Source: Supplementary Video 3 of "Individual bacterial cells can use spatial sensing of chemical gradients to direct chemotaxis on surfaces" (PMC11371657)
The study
The authors use microfluidics, cell tracking and a fluorescent reporter to study how surface-attached Pseudomonas aeruginosa sense chemical gradients during pili-based twitching motility.

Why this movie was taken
It is one of 16 fields of view from experiments in which cells are exposed to a gradient of succinate (a chemoattractant) whose direction is switched by 180° in a Y-shaped microfluidic channel. The cells are a ΔpilT strain expressing PilT-YFP, a fusion of the pilus retraction motor (greyscale). False-colour blue is a dye; in this movie it marks the medium without succinate, so the undyed dark side carries succinate (up to 2 mM). The arrow at the bottom points towards increasing succinate. Flow runs from top to bottom. YFP images were taken about every 2.5 min; the printed clock runs from 0.0 to 47.5 min. The movie contains repeated frames and a pause added by the authors. Single panel; scale bar 10 µm.

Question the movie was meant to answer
How do cells that are not moving, and the PilT-YFP signal inside them, behave before and after the gradient changes direction?

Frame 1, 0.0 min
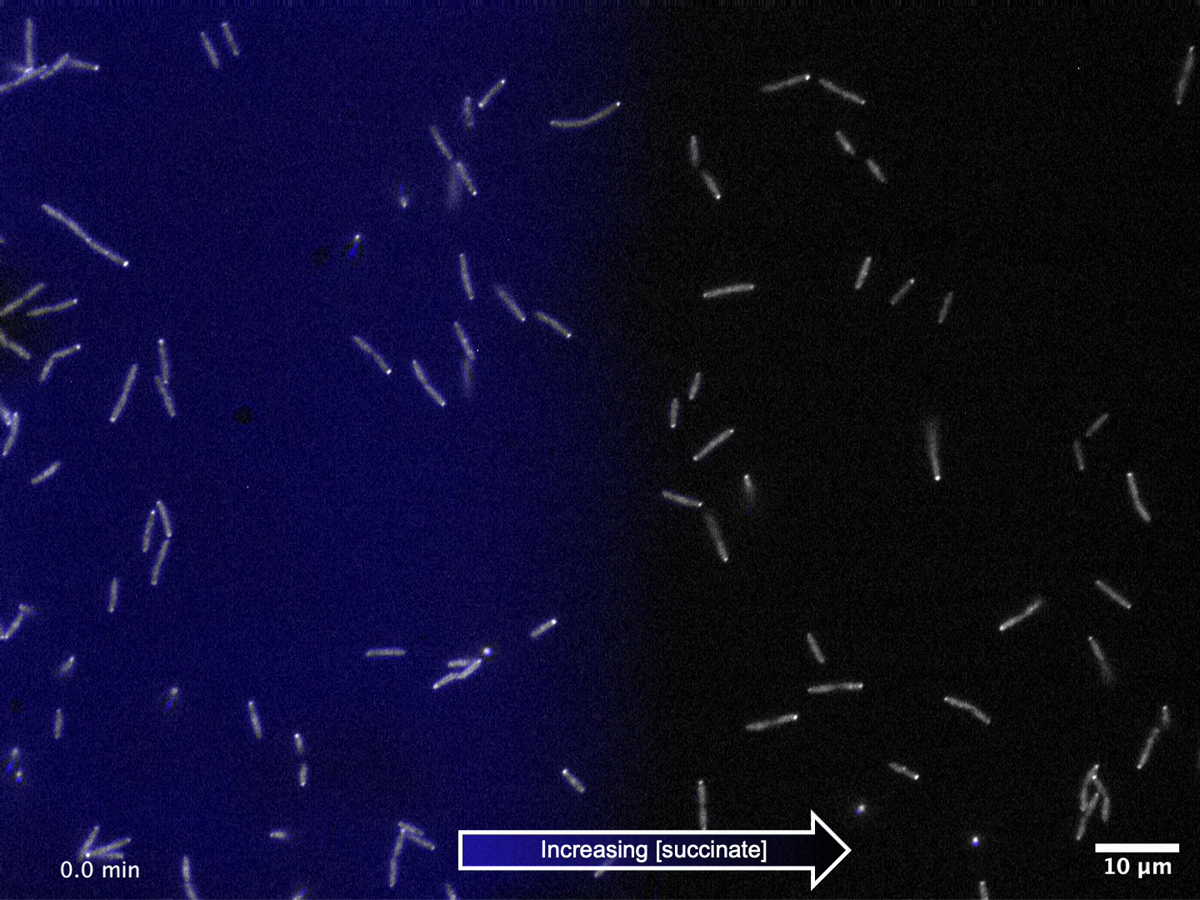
These are single *Pseudomonas aeruginosa* rods attached to a surface, which they can cross by twitching. Type IV pili extend from a pole, grip the surface and are pulled back by motors including PilT, so the pole where pili are active sets the direction of travel. Because the native pilT gene is deleted, the PilT-YFP fusion is the cells' PilT, and its signal reports where this retraction motor gathers. From other work, PilT can sit at both poles, often more at the leading one, and relocates when a cell reverses (PMC12632253).

Two streams flow side by side and mix sideways by diffusion, so succinate, a carbon source and attractant, rises across a zone that the dye shows as about 20 µm wide, roughly five cell lengths; cells farther away probably feel a shallower gradient. Reversing it will test whether a stationary cell relocates its motor toward the new high-succinate side, which could suggest that it compares conditions across its own body.

At the start, PilT-YFP fills the cytoplasm faintly and is concentrated in polar spots. Many cells have one dominant spot and others two or none clear. Rods lie in many orientations, yet among those lying across the flow about 12 are brighter at the up-gradient pole and 5 at the down-gradient pole, a modest bias toward succinate. One frame cannot show which cells are stationary; rods blurred at one end are probably tilted off the surface.

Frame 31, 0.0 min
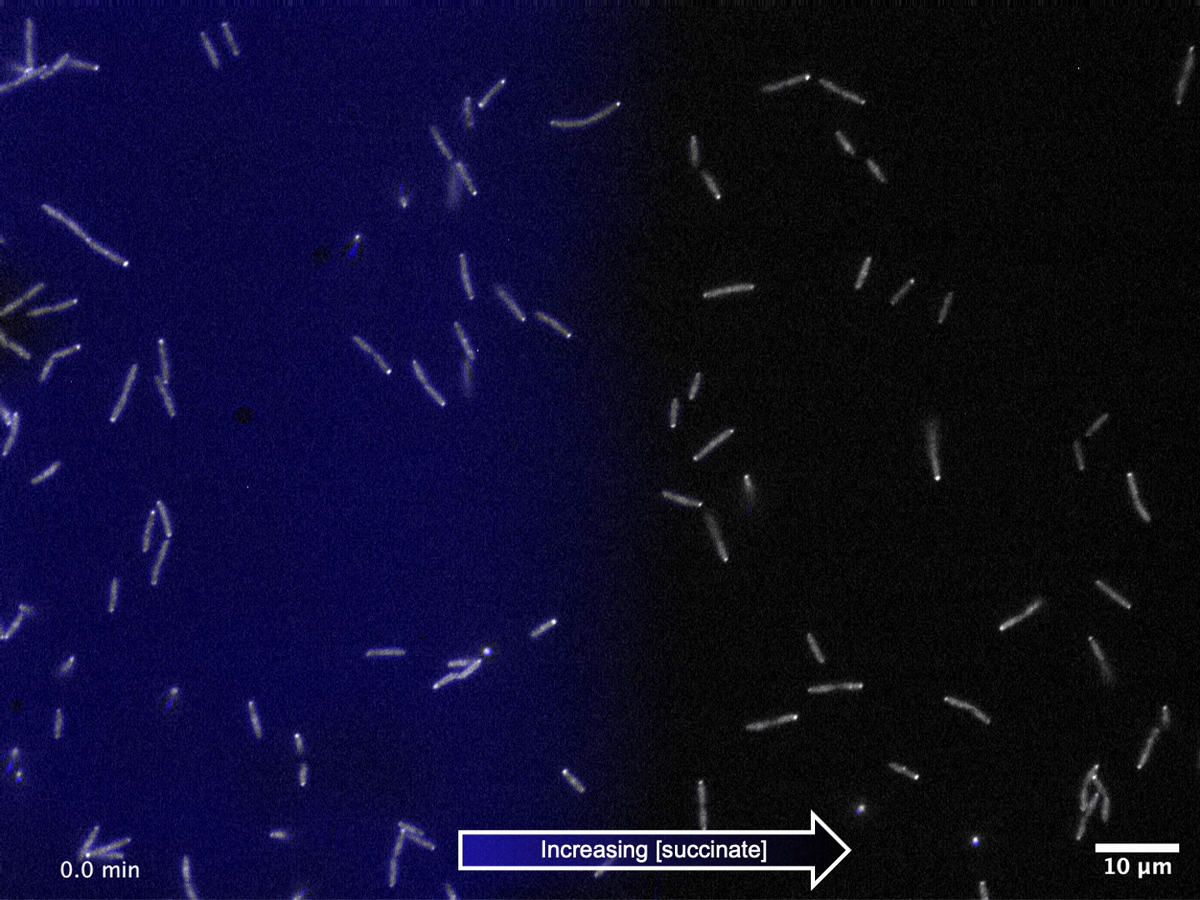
No biological time has passed: the clock still reads 0.0 min, and every rod and polar PilT-YFP spot is where it was, because the same image is being repeated. The cells' stillness here is therefore not evidence that they have stopped twitching, and the unchanged spots do not show that PilT polarity is stable. Both can be judged only once the clock advances, with images about 2.5 min apart. The gradient also still has its original direction, so this remains the state before the reversal, against which any later shift of PilT between poles should be compared.

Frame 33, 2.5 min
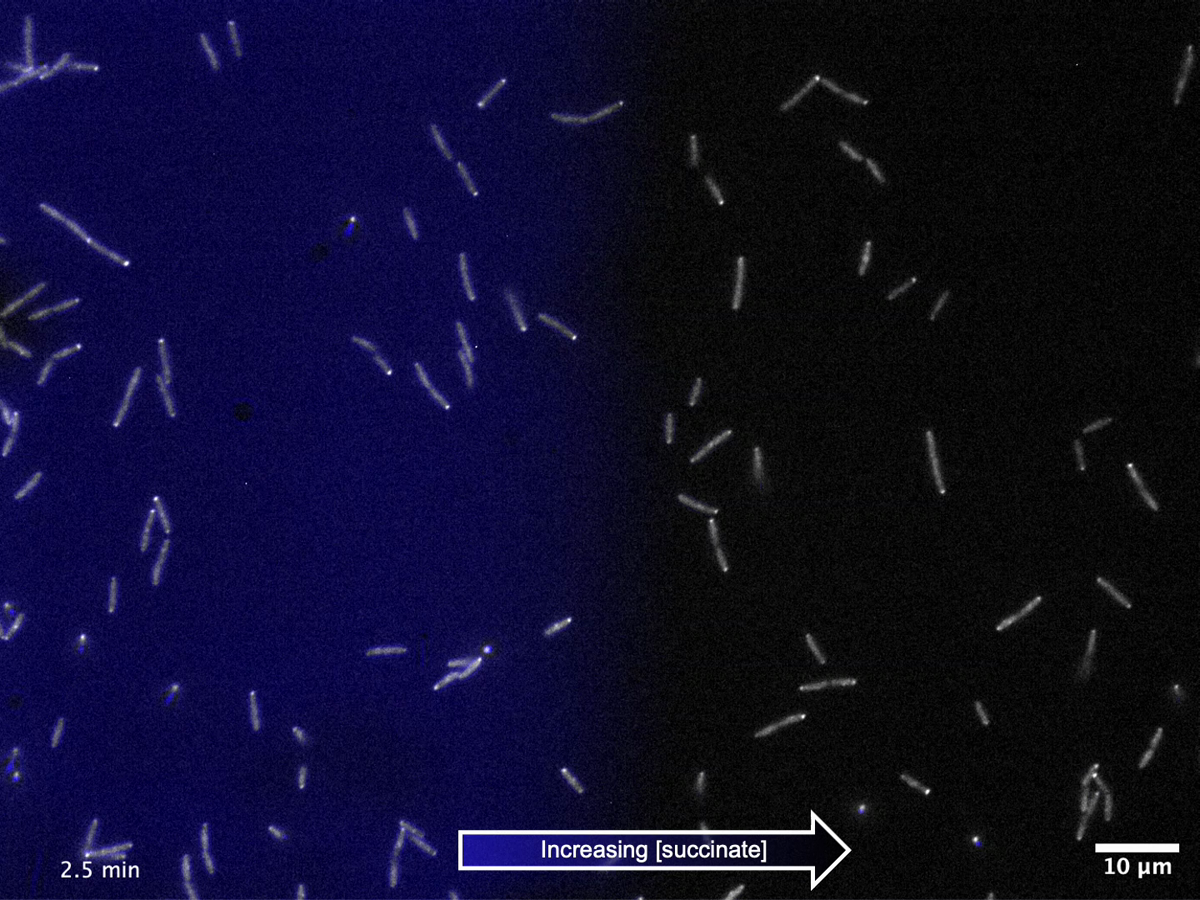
The cells are alive and pulling on the surface, but most travel little: over 2.5 minutes many rods shift by less than a micrometre, while a few swing or tilt. Just on the succinate side of the mixing zone, what appears to be one rod has turned by nearly 90° with little net travel. Another, farther up-gradient, has pivoted about its PilT-rich pole. Uneven pilus pulls probably drive such turns, though flow could help swing a loosely held cell. Several tilted rods now lie flat and at least one has lifted, so attachment itself is changing.

PilT-YFP mostly stays at the same pole in cells that can be followed, including nearly stationary ones. Polarity therefore seems to outlast small movements, and a bright PilT pole does not by itself mean the cell is travelling. One rod on the low-succinate side has kinked near its middle, perhaps as dividing daughters begin to separate. The gradient is still in its original direction.

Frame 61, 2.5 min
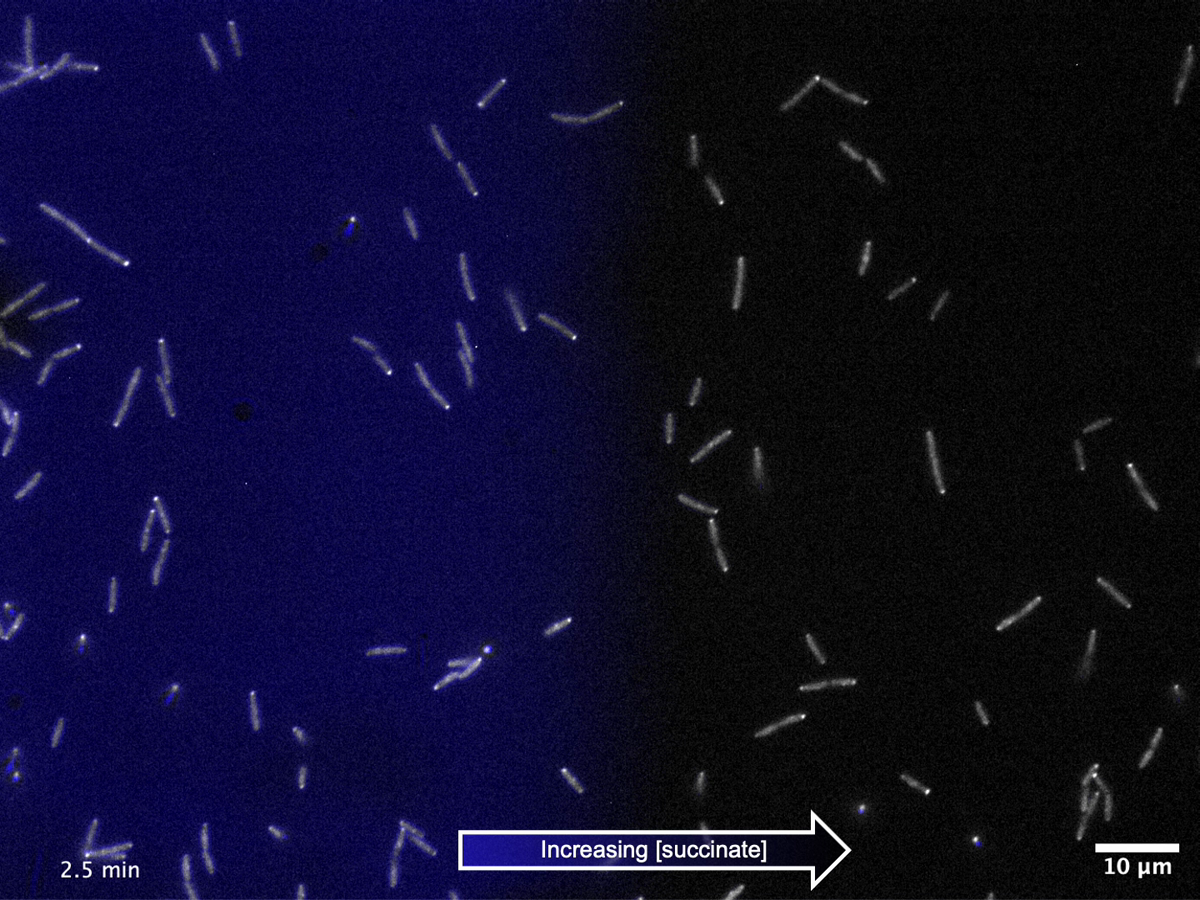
The cells have not been given any more time: the clock still reads 2.5 min and the same image is repeated, so neither the unchanged rods nor their unchanged PilT-YFP spots add evidence for stalled motility or stable polarity. Succinate still rises in its original direction.

The held image does show why PilT polarity must be followed cell by cell. The longest rod on the low-succinate side carries PilT-YFP near its middle as well as a brighter spot at one end. It is probably a cell building its division site, or two cells lying end to end, with the middle spot marking a pole where they meet. A dividing cell builds two new poles there, so PilT gathering at mid-length could reflect the cell cycle rather than a response to succinate. Such cells are poor tests of whether the motor switches poles after the reversal.

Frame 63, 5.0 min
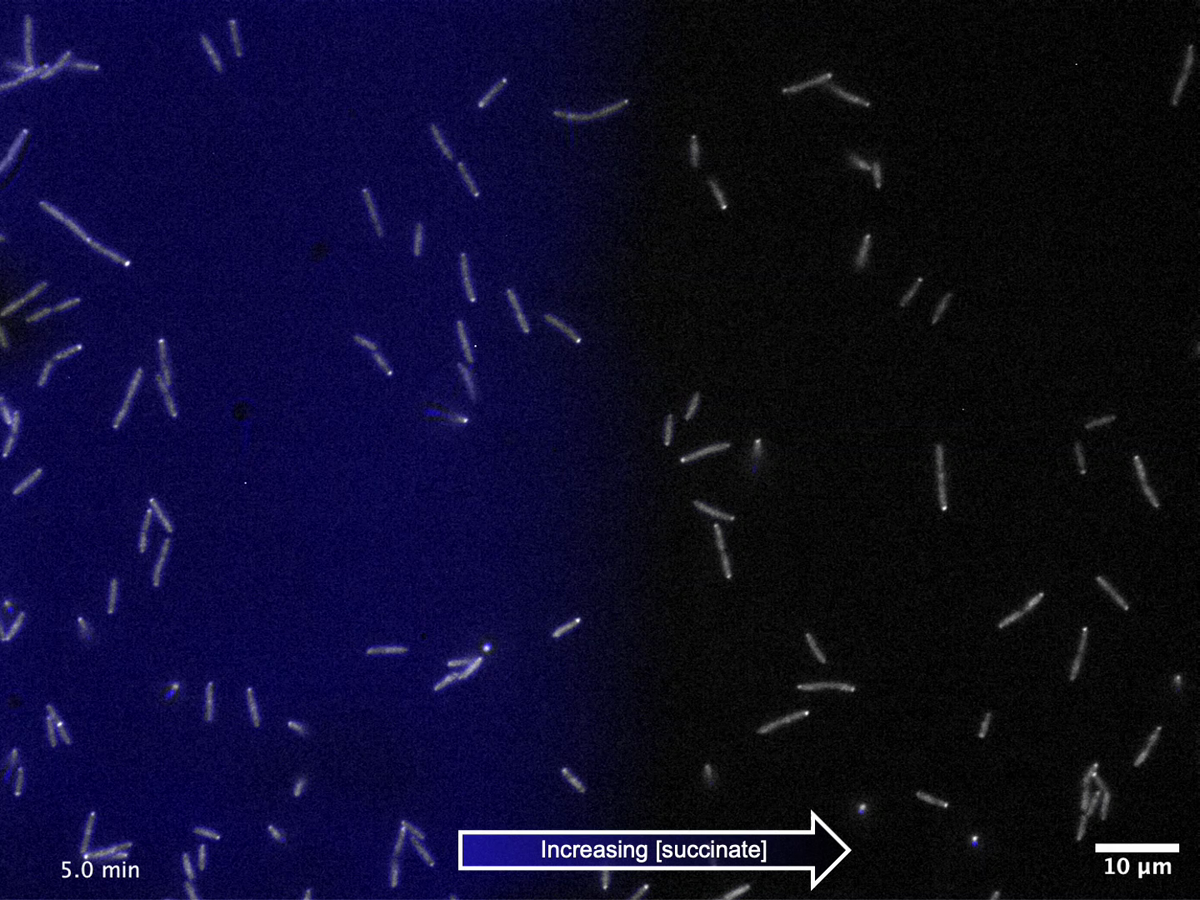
The cells are still in the original gradient and keep exchanging small pulls, tilts and landings for little net travel. Most rods stay within about a micrometre of their previous place, but near the mixing zone one rod on the low-succinate side no longer lies flat. It has probably reared up, with its PilT-rich pole in focus about 2 µm away, though a different cell could have landed there. Nearby, a tilted rod has lain down and its polar spot looks weaker; tilt stacks fluorescence along the line of sight, so this need not mean PilT has left.

Just inside the succinate side, a rod has rotated about 20° and now has a clearer PilT-YFP spot at its down-gradient pole. PilT can therefore apparently redistribute without a reversal, a baseline for later changes. Farther up-gradient, a rod has slid nearly 2 µm with its brighter pole leading, as expected for pilus pulling, but it moved downstream, so flow may have helped.

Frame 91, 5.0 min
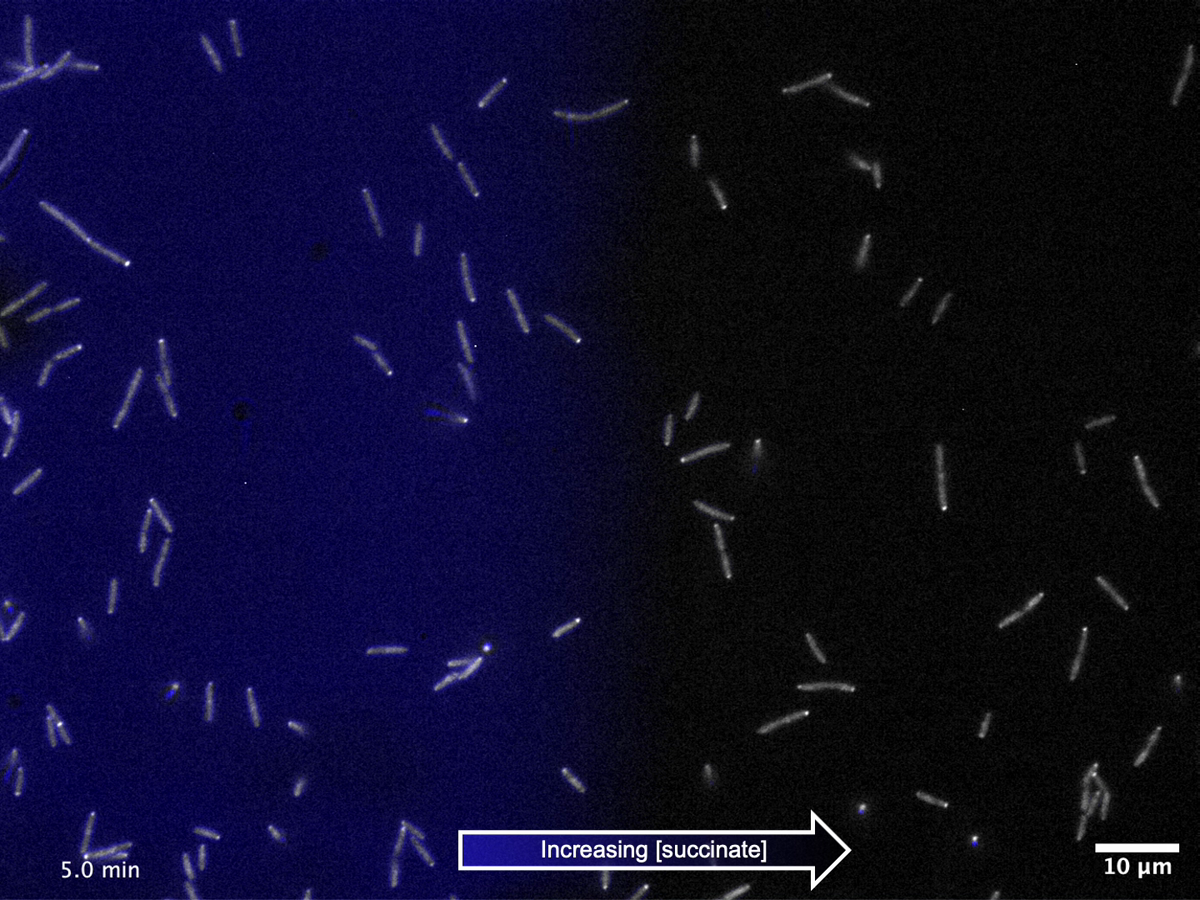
The cells have had no further time to act: the clock still reads 5.0 min, and every rod and PilT-YFP spot is unchanged because one image is being held. This adds nothing about whether stationary cells keep their polarity, and succinate still rises in its original direction.

The held image does show which cells can best test the coming reversal. Rods lying along the flow have both poles at nearly the same succinate concentration, so they would gain little from comparing their ends. Rods lying across the mixing zone should have the largest difference between poles. Among these, several on or near the low-succinate edge carry their brighter PilT-YFP spot at the up-gradient pole, while one just inside the succinate side carries it at the down-gradient pole. PilT placement is therefore mixed even where the gradient is steep, so each cell must be compared with its own starting state.

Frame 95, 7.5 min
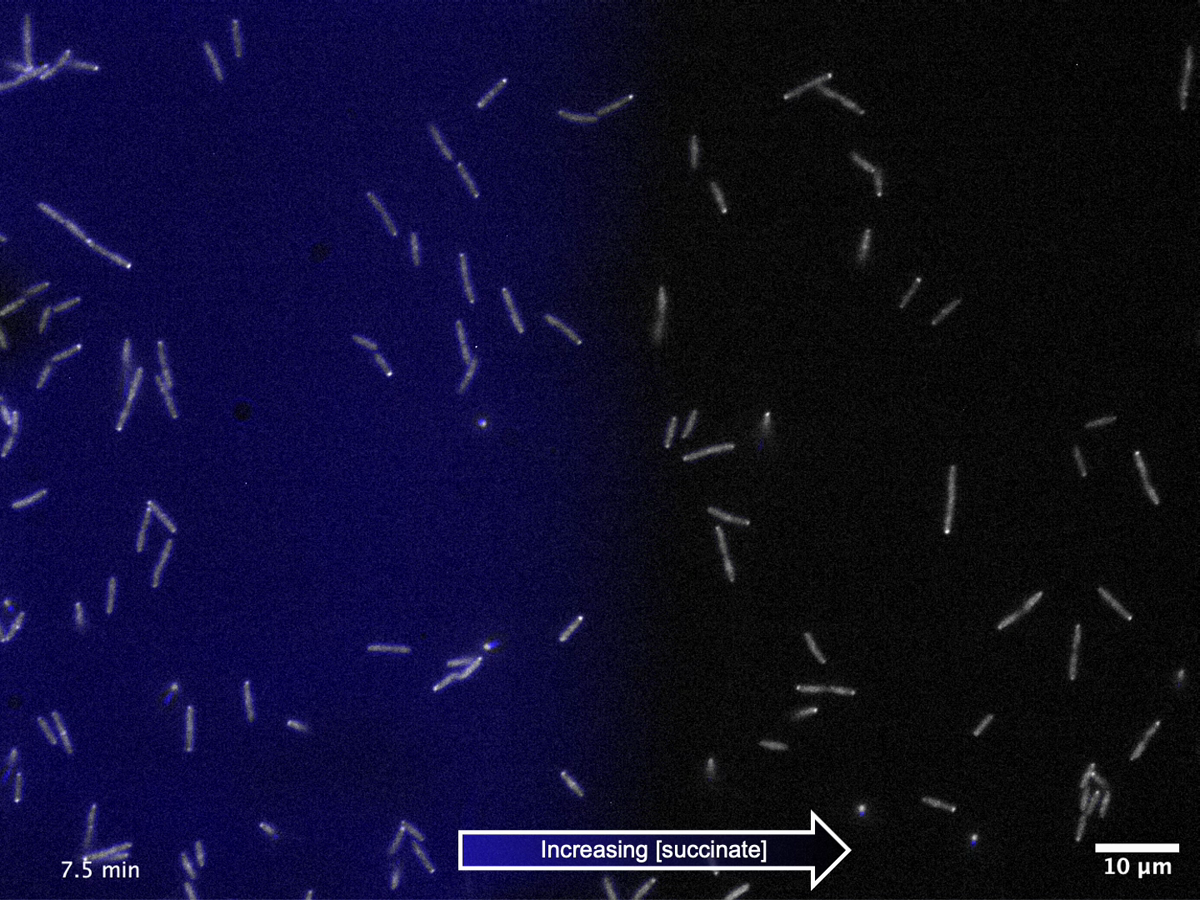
The cells keep growing and dividing while they pull on the surface, still in the original gradient. On the succinate side, a rod about 6 µm long has been replaced by two rods about half that length, one tilted and one slightly downstream. It has probably divided and its daughters have separated. A neighbour now shows a mid-length gap in PilT-YFP, probably a forming septum.

Nearby, a rod has slid almost 2 µm up-gradient with its brighter pole ahead. The rod that slid downstream earlier has gone nearly 3 µm farther, also PilT-rich pole first, consistent with sustained pulling from one end, although flow could still help. A rod on the low-succinate edge has turned nearly 20° in place while keeping its bright up-gradient pole. By contrast, the down-gradient spot I noted in a rotated rod has weakened, so that redistribution may have been transient or partly a tilt effect. A new, partly tilted rod near the mixing zone has probably just landed.

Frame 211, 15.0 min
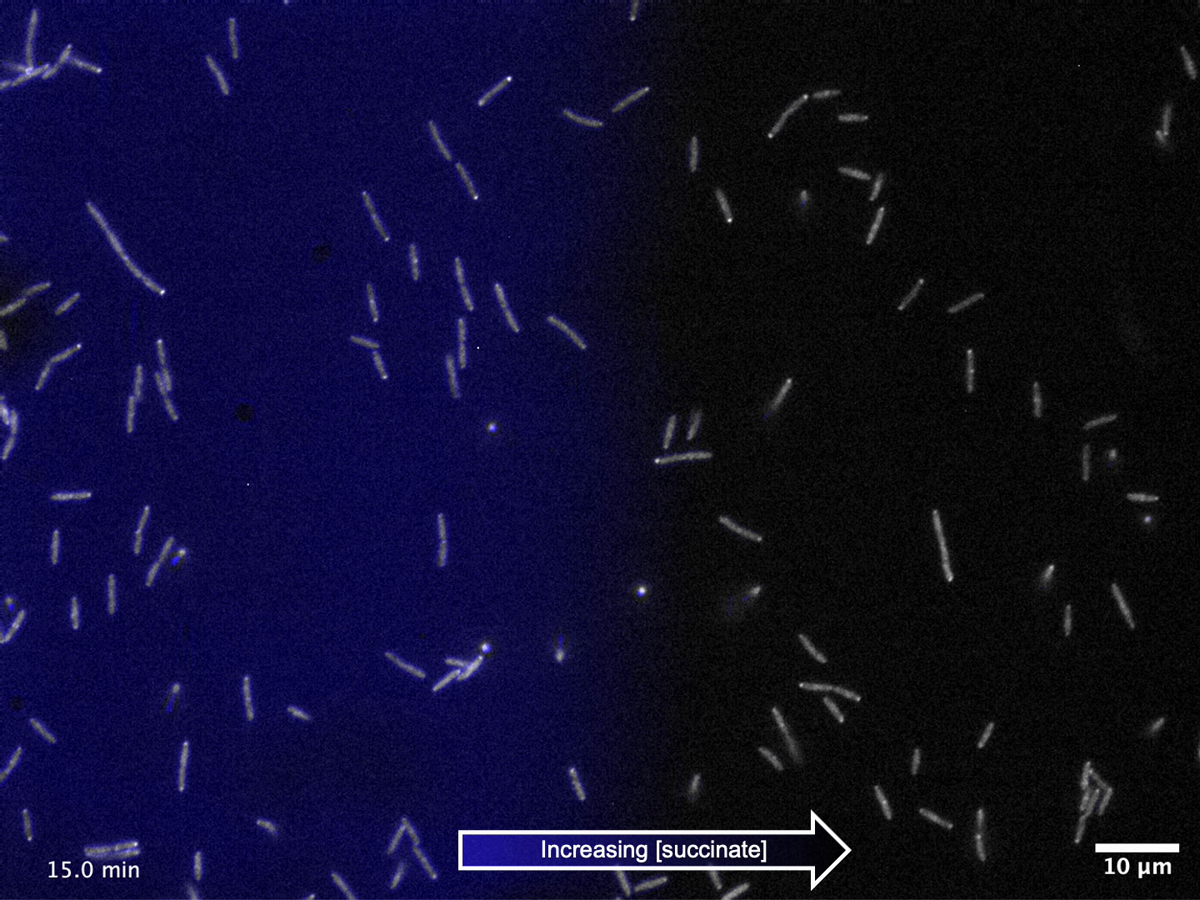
The population is now sorting into steady twitchers and near-stationary cells, still before the reversal. A rod on the low-succinate edge swung to lie along the gradient, then advanced its PilT-YFP-rich pole about 7 µm toward succinate and slightly upstream, so flow did not carry it. By 15.0 min it is a compact bright spot, probably standing on end.

Just inside the succinate side, another rod crept about 3 µm down-gradient as PilT-YFP brightened again at its leading, down-gradient pole, after fading earlier. The rod sliding downstream also continues, PilT-rich end first. In these movers, motor position matches travel direction better than it matches the gradient, although across the field bright poles still face succinate more often than away (11 against 3 among rods lying across the flow). Some almost stationary low-succinate rods also keep one bright pole.

The kinked rod has separated into two, supporting division, and an up-gradient rod has also split. The longest cell stays joined and slides about 5 µm, PilT-rich pole ahead.

